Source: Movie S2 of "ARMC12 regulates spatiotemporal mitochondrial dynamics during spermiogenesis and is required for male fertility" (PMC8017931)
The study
The authors use CRISPR/Cas9 to make mice lacking ARMC12, an armadillo-repeat protein made mainly in the testis, and examine the spermatozoa of these males and what the protein does while sperm are being formed.

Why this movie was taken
It is part of the description of sperm movement in the mutant. Spermatozoa come from a male homozygous for an 8-bp deletion in Armc12 (label in the frames: Armc12-8/-8 KO). A companion film, Movie S1, shows heterozygous (Armc12-8/wt) controls. According to the methods, sperm from the cauda epididymis were suspended in TYH medium, which can induce capacitation, and filmed after 30 min of incubation. Single panel, greyscale, bright objects on a dark background; no fluorescent marker is mentioned for this film, and the optics are not stated in the text available. No clock or scale bar is visible in the frames seen; frame interval and playback speed are not given.

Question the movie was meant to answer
How do spermatozoa without ARMC12 move, and what are their shape and posture as they do so?

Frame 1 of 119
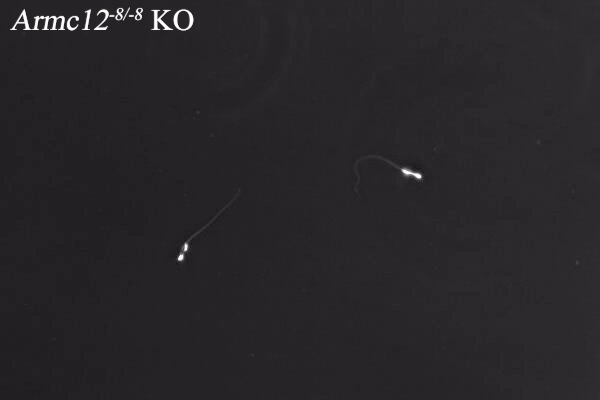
Two spermatozoa from an Armc12-null male lie well apart, so each shows the form its own flagellum can take. A mouse sperm carries a hook-shaped head of condensed DNA on a flagellum of roughly 120 µm. A 9+2 axoneme runs along it, and dynein motors slide its microtubules to generate bending waves. Just behind the head, mitochondria normally coil around the axoneme and outer dense fibres as a tight sheath, supplying ATP and supporting this midpiece; farther back, the principal piece makes ATP by glycolysis. Capacitating medium normally lets bicarbonate, cAMP and calcium signalling make the beat more vigorous.

The film asks how this machinery performs when a testis protein was missing during sperm assembly. Armadillo-repeat proteins often bind other proteins, so a structural fault is plausible, but mitochondria are not labelled here.

Both cells retain a long flagellum. One tail is nearly straight, whereas the other arches and turns back sharply toward its tip, possibly a bending wave caught mid-beat or a fixed bend. Strong light scatter marks two lobes at each front end, about a sixth of the visible tail apart. In heterozygous sperm of the companion film, the head and the far end of the midpiece are also two bright points, but nearly twice as far apart along a slender midpiece. A shortened, clumped or folded midpiece behind the head is therefore likely; if it is folded, the leading lobe could be the fold. One frame cannot establish motility.

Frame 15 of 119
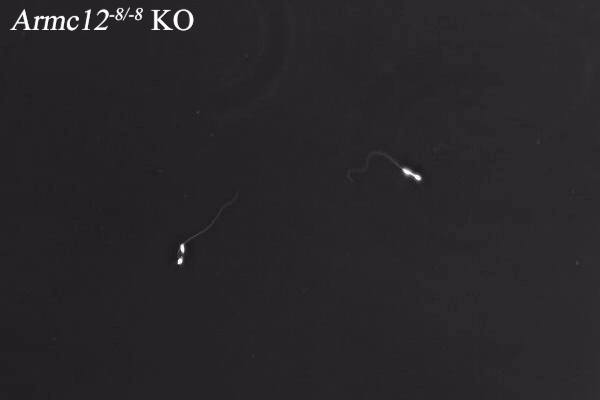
The arched mutant sperm sends bending waves from base to tip, so its dyneins are active and coordinated along the axoneme. A reverse bend forms about halfway down the tail near frame 5, runs to the tip by about frame 11, and a second one starts behind it by frame 14. Each passage turns the distal tail from an arch to a serpentine and back to a hook, so the distal hook is a phase of the beat. The arch nearer the head keeps its sense throughout, as expected from an asymmetric beat or a stiff curved segment, and the front end turns by only about 9 degrees.

The other cell's nearly straight tail takes on a shallow S and starts to ripple beyond its midpoint. Its two-lobed front end opens its angle with the tail from about 30 to 50 degrees, either by turning or because a bent cell is rolling about its long axis. This cell moves forward by about 3% of a tail length, whereas the arched cell stays in place.

Weak thrust could explain such small progress, and the arched cell could also be held by the glass. The mitochondrial sheath remains unresolved, and without a frame interval beat frequency cannot be judged.

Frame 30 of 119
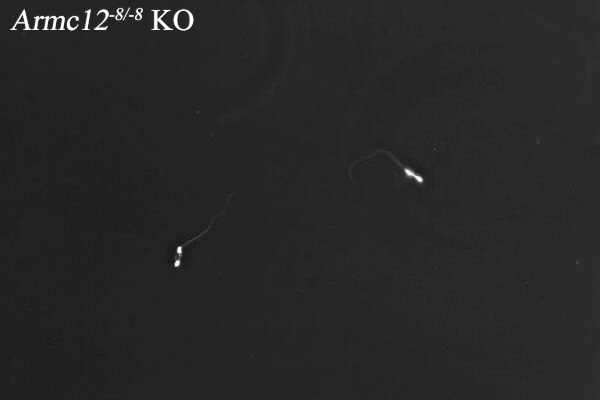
Both mutant sperm are creeping forward, so the idea that they are held by the glass loses ground. Each front end advances by only about 3-5% of a tail length, and the two cells move in different directions, each with its lobed end leading, while nearby specks stay put; a shared current would not do that.

Bending waves are strongest in the far flagellum. In the arched cell, the second reverse bend runs to the tip by about frame 20, smaller ones follow close to the tip, and the distal tail then swings outward into a wider arch, while the arch nearer the head always curves to the same side. In the other cell, ripples arise just beyond the middle of the tail and run to the tip, one about every five or six frames, yet the angle between front end and tail stays near 50-55 degrees. The proximal flagellum is therefore probably stiff or held bent, leaving distal waves to provide weak thrust.

Faint paired edges now enclose a dark gap between this cell's lobes, as two strands of a folded midpiece might, although the outline of retained cytoplasm would look similar.

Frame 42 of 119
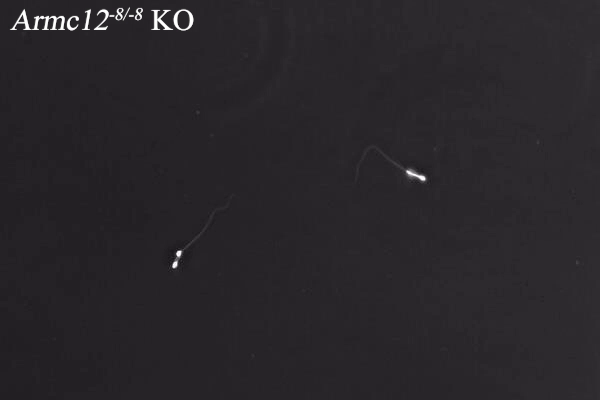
Bending waves in these mutant sperm keep travelling from base to tip, so dynein activity remains coordinated along the axoneme. In the arched cell, a third strong reverse bend forms about halfway down the flagellum, shifts progressively toward the tip and runs off the end by about frame 39. The main arch then sharpens slightly farther from the head while the flagellum behind the neck straightens, so the arch is not wholly fixed and the proximal flagellum is not wholly rigid.

As that region straightens, this cell's front end swings by roughly 10 degrees, almost all of it in the last few frames, consistent with its turning against the changing bend. The other cell's distal tail keeps rippling. Its angle with the front end eases from about 50 to 30 degrees, its proximal curve becomes shallower, and the dark gap between its lobes narrows. Joint change of all three suggests that a bent cell is beginning to roll, though a flexing neck is still possible.

Both cells gain only a few percent of a tail length. Wave propagation therefore survives loss of ARMC12, while thrust appears poor, perhaps because proximal bending is shallow or an abnormal front end adds drag. The frames cannot separate these.

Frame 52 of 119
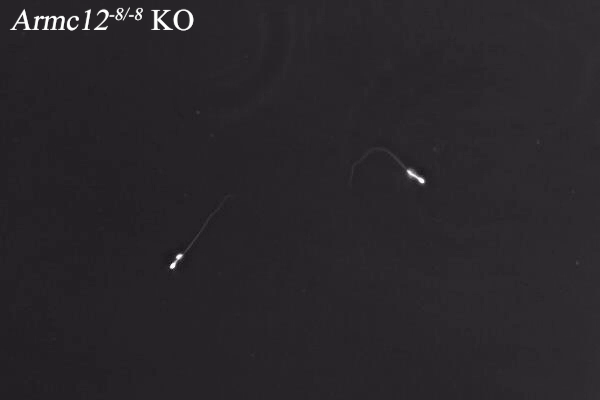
The arched mutant sperm loses most of its distal beat. Its sharp bend moves outward until about frame 47 and a gentler arch of the same sense takes its place, curving the proximal flagellum that had just straightened; the front end swings back by 10-15 degrees, undoing the previous turn. After that, bends are confined to the last part of the tail, and the distal tail swings through less than half the angle it did before. No strong reverse bend now starts at mid-tail, probably because dyneins on one side of the axoneme dominate or the proximal region resists reverse bending; a turn of the beat plane away from view could add to the effect.

The other cell's distal tail runs through about two more waves and then nearly straightens. Its front end comes into line with the tail, its proximal curve almost vanishes, and the paired edges between its lobes merge into one strand. A bent front end and curved tail seen edge-on as the cell rolls would do all of this together; a neck straightening alone would not close the gap.

Neither sperm gains appreciable distance, so active bending still converts poorly into progress. The cause, whether midpiece structure, energy supply or drag, remains unresolved.

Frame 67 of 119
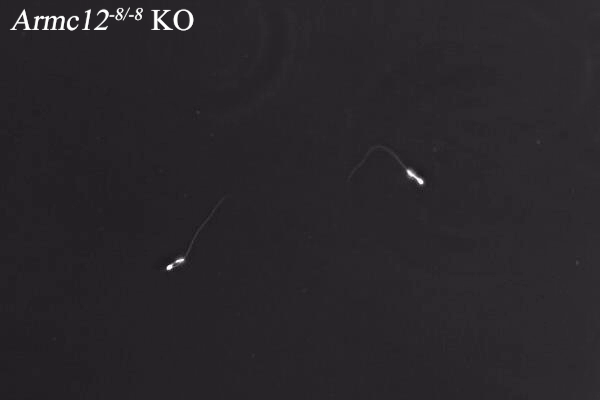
The straighter-tailed sperm passes through the in-line posture and bends to the opposite side. Its two lobes swing steadily by about 25 degrees, until the front end meets the tail at about 35 degrees on the other side from before, and the tail's slow proximal curve reverses with it. Its distal ripples are unusually small while the cell is nearly in line, and the paired edges with their dark gap reappear as the angle opens. All of these follow if a rigid bent cell with a flattened beat rolls about its long axis, so rolling now explains the change better than a flexing neck; mouse sperm normally roll in step with the flagellar beat (PMC4354980), whereas this turn takes many beats. The front of the cell moves by about 5% of a tail length, in part by turning.

In the arched cell, the main arch stays in place and the front end hardly moves. Small bends still run out over the distal tail, but they swing it through only a fraction of the angle seen early on. The axoneme there is therefore beating weakly at its far end, not paused.

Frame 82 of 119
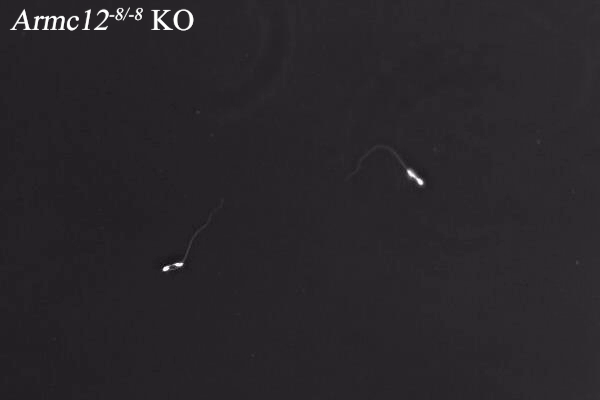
The straighter-tailed sperm completes a half roll. Its front end keeps turning the same way by another 14 degrees and now meets the tail at about 50 degrees, the same angle as around frames 18-28 but on the opposite side. The proximal curve of the tail is reversed too, and the front end looks like a mirror image of its earlier self: the faint outer strand again lies on the side away from the tail, with the dark gap inside it. A flexing neck would not swap these sides, so the front end and neck probably form one rigid, bent structure that rolls with the cell. A looped or folded midpiece would give such paired strands, but so would the outline of retained cytoplasm. Meanwhile its distal tail ripples once every five or six frames, so many beats pass during each half roll.

In the arched cell, the distal part hooks, straightens and hooks again, yet the main arch and front end stay almost in place. Distal dyneins still have usable ATP, while proximal sliding is probably restrained, by a stiff segment or by dyneins on one side remaining engaged. The front of the rolling cell advances by about 4% of a tail length, and the arched cell by almost nothing.

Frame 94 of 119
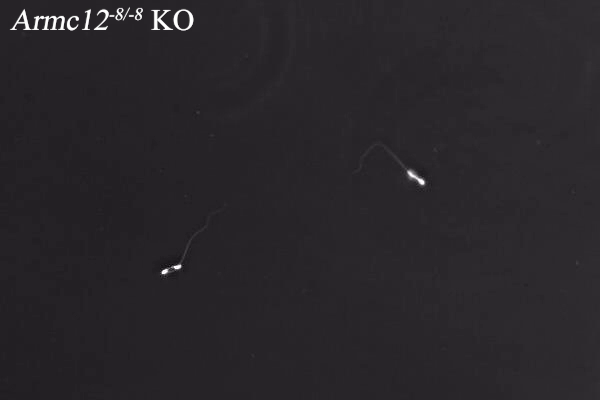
The distal axoneme of the straighter-tailed mutant is cycling regularly: its far tail passes through about two waves, each running from mid-tail to tip, while the flagellum behind the neck holds nearly the same curve. Dyneins there are therefore still switching sides with usable ATP, probably from glycolysis in the principal piece. The turn of the front end has stopped and is just reversing, as its angle with the tail eases by about 5 degrees, which is what a steady roll would show after the bend has been seen fully side-on. The cell gains about 4% of a tail length. Its front end keeps its paired edges and dark gap, still compatible with a folded midpiece but not identifying one.

In the arched cell, small distal bends come and go before the main arch sharpens and the flagellum between arch and neck straightens, as in its earlier cycle. The held arch thus seems able to change slowly and is not a permanent arrest. As the proximal flagellum straightens, the front end turns back by about 5 degrees, with almost no forward gain, so this bending again mainly rocks the cell.

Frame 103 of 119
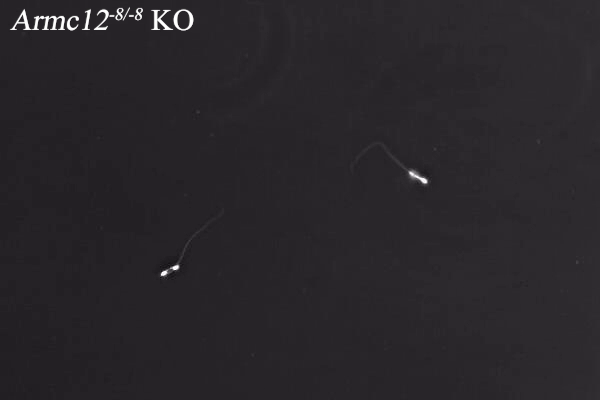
The arched mutant sperm's distal beat recovers a little around a held bend. Its arch narrows, opens until the distal flagellum lies shallow with a sharp hook at the tip, then narrows again as the hook unrolls, while the arch's apex stays at nearly the same distance from the neck. The distal swing is larger than in the middle of the film but still well below its early size, and no reverse bend starts at mid-tail. Distal dyneins probably keep switching sides, while farther forward the axoneme is restrained or biased toward one side. The straightened proximal flagellum turns the front end by about 8 degrees.

In the straighter-tailed cell, the far tail runs through one to two more waves before smoothing, with its proximal curve almost unchanged. Its front end turns back by roughly 7 degrees toward the line of the tail, and the dark gap between its lobes narrows while the lobes keep their spacing, as expected if the bent cell goes on rolling.

The front tips shift by about 4% of a tail length in the arched cell, much of it by turning, and about 2% in the other. The distal waves thus still yield little thrust.

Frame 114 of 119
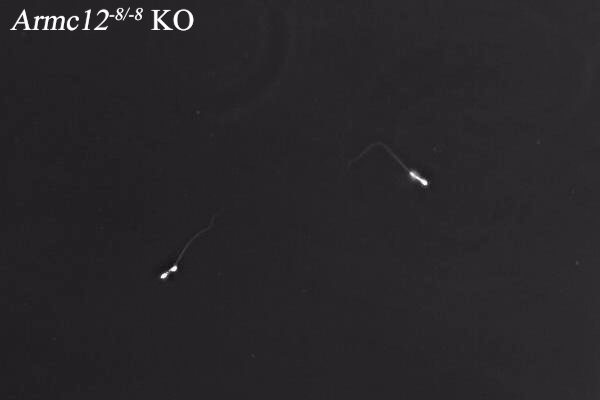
The straighter-tailed mutant keeps rolling slowly while its distal axoneme keeps beating. Its front end turns by another 10 degrees toward the line of the tail, so their angle eases from about 40 to 25 degrees, and the paired edges between the lobes draw together until the dark gap closes. The lobes themselves keep their spacing, so the front end is turning edge-on and not shortening. Meanwhile the far tail runs through about two waves, ending in a sharp tip bend. The gap still cannot identify a midpiece loop, since retained cytoplasm around the midpiece could give the same outline.

The arched cell again narrows, then opens its distal tail around an apex that hardly moves, while its front end turns by about 5 degrees. Distal dyneins are therefore still switching and have ATP, while proximal sliding is probably slow or restrained.

The front tips shift by only about 4% of a tail length in the straighter-tailed cell and 2% in the arched one. Without ARMC12 these two cells keep a working axoneme but gain little progress; the film cannot say whether the fault lies in midpiece structure, energy supply or drag.

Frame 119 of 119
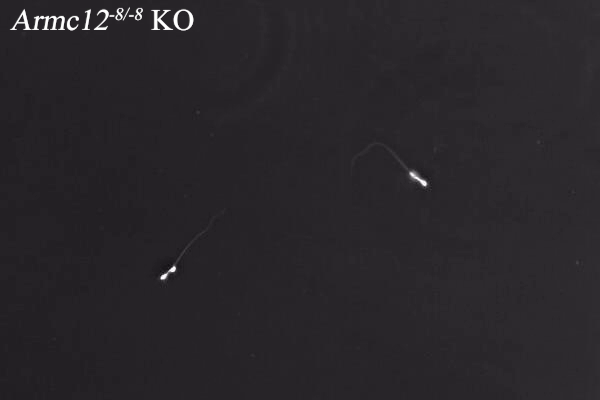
The straighter-tailed mutant rolls almost edge-on again while its distal axoneme keeps switching. Its sharp tip bend first moves outward into a smooth arch with a hooked end, and the far tail then becomes a shallow ripple. The proximal curve flattens by about a third, front end and tail come within about 15 degrees of a line, and the paired edges between the lobes stay merged in a thin bridge. This repeats the in-line view seen near frames 50-54, so it supports a rigid, bent front end on a rolling cell, not a flexible neck. Whether the two strands are a folded midpiece remains unproven.

In the arched cell, the distal tail curls under from a shallow slope into a hook, while the arch's apex barely moves. Proximal sliding there is probably still slow or biased to one side.

Both front ends shift by only 1-2% of a tail length. These two cells thus end with active flagella and poor thrust; structural imaging would be needed to attribute this to a midpiece defect.

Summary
Mouse sperm swim when axonemal dyneins slide microtubules and send bending waves from neck to tip, powered by ATP from midpiece mitochondria and principal-piece glycolysis. Both sperm lacking ARMC12 keep this machinery running but gain little distance. No clock is given, so times are frame numbers.

In the arched cell, three strong reverse bends form near mid-tail and run to the tip (starting near frames 5, 14 and 32). After about frame 42 the distal swing falls to less than half and recovers only partly from about frame 90. The main arch keeps one sense throughout and its apex mostly stays in place.

The straighter-tailed cell sends a distal ripple to its tip about every five or six frames. Its front end meets the tail at about 50 degrees on one side (frames 15–30), comes into line (frames 50–54), opens to about 50 degrees on the other side (frames 80–90), then eases to about 15 degrees by frame 119. The later front end is a mirror image of the earlier one, so the bent cell probably rolls slowly.

Over the whole film the straighter-tailed front end advances roughly a third of a visible tail length and the arched one about a tenth, in different directions, so both creep under their own power.

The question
The movie answers the question partly. These two mutant sperm are motile: their tails bend in every interval, but almost only in the distal half, while the front end and proximal tail stay stiff or held. In the heterozygous film (Movie S1) the midpiece itself bends to both sides and swings the head through tens of degrees in each beat; the mutant front ends waver by only a few degrees with the fast beat. Heterozygous heads gain about a quarter to three quarters of a tail length, so net distance overlaps and the beat form separates the films better. The posture also differs: the mutants' two bright lobes lie at about 60% of the spacing between head and midpiece end in heterozygotes, with a heavy rear lobe, which fits a shortened, clumped or folded midpiece. Loss of ARMC12 is reported to disturb the mitochondrial sheath (PMC8885739), but the film cannot resolve mitochondria, absolute beat frequency or speed, and two cells are few.

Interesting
1. Distal bends cycle while the front end and main arch stay almost fixed. The midpiece may be stiff while distal dyneins have ATP; sperm lacking CCDC112, with a faulty mitochondrial sheath, also show a stiff midpiece (PMC12218091). The pattern is clear in both cells; the cause is a guess. High-speed curvature tracking, and demembranated sperm reactivated with ATP, would separate mechanics from energy supply.

2. The straighter-tailed cell probably makes a half roll between about frames 24 and 83, during some ten beats. Front angle, proximal curve and paired edges all reverse side together, so a rigid bend rolling explains them better than a flexible neck. Confidence is fairly high. Three-dimensional imaging would confirm it.

3. Paired edges enclose a dark gap between that cell's lobes whenever its bend is seen side-on, and merge when it is in line. This could be a folded midpiece or retained cytoplasm; sperm lacking ODF4 have hairpin flagella with a large cytoplasmic droplet, a motile principal piece and an immotile midpiece, and swim backward (PMC9941515). If these cells are similar, the leading lobe could be the fold and not the head. Confidence is low. DNA, mitochondrial and acrosome stains in live sperm, followed by electron microscopy, would identify it.

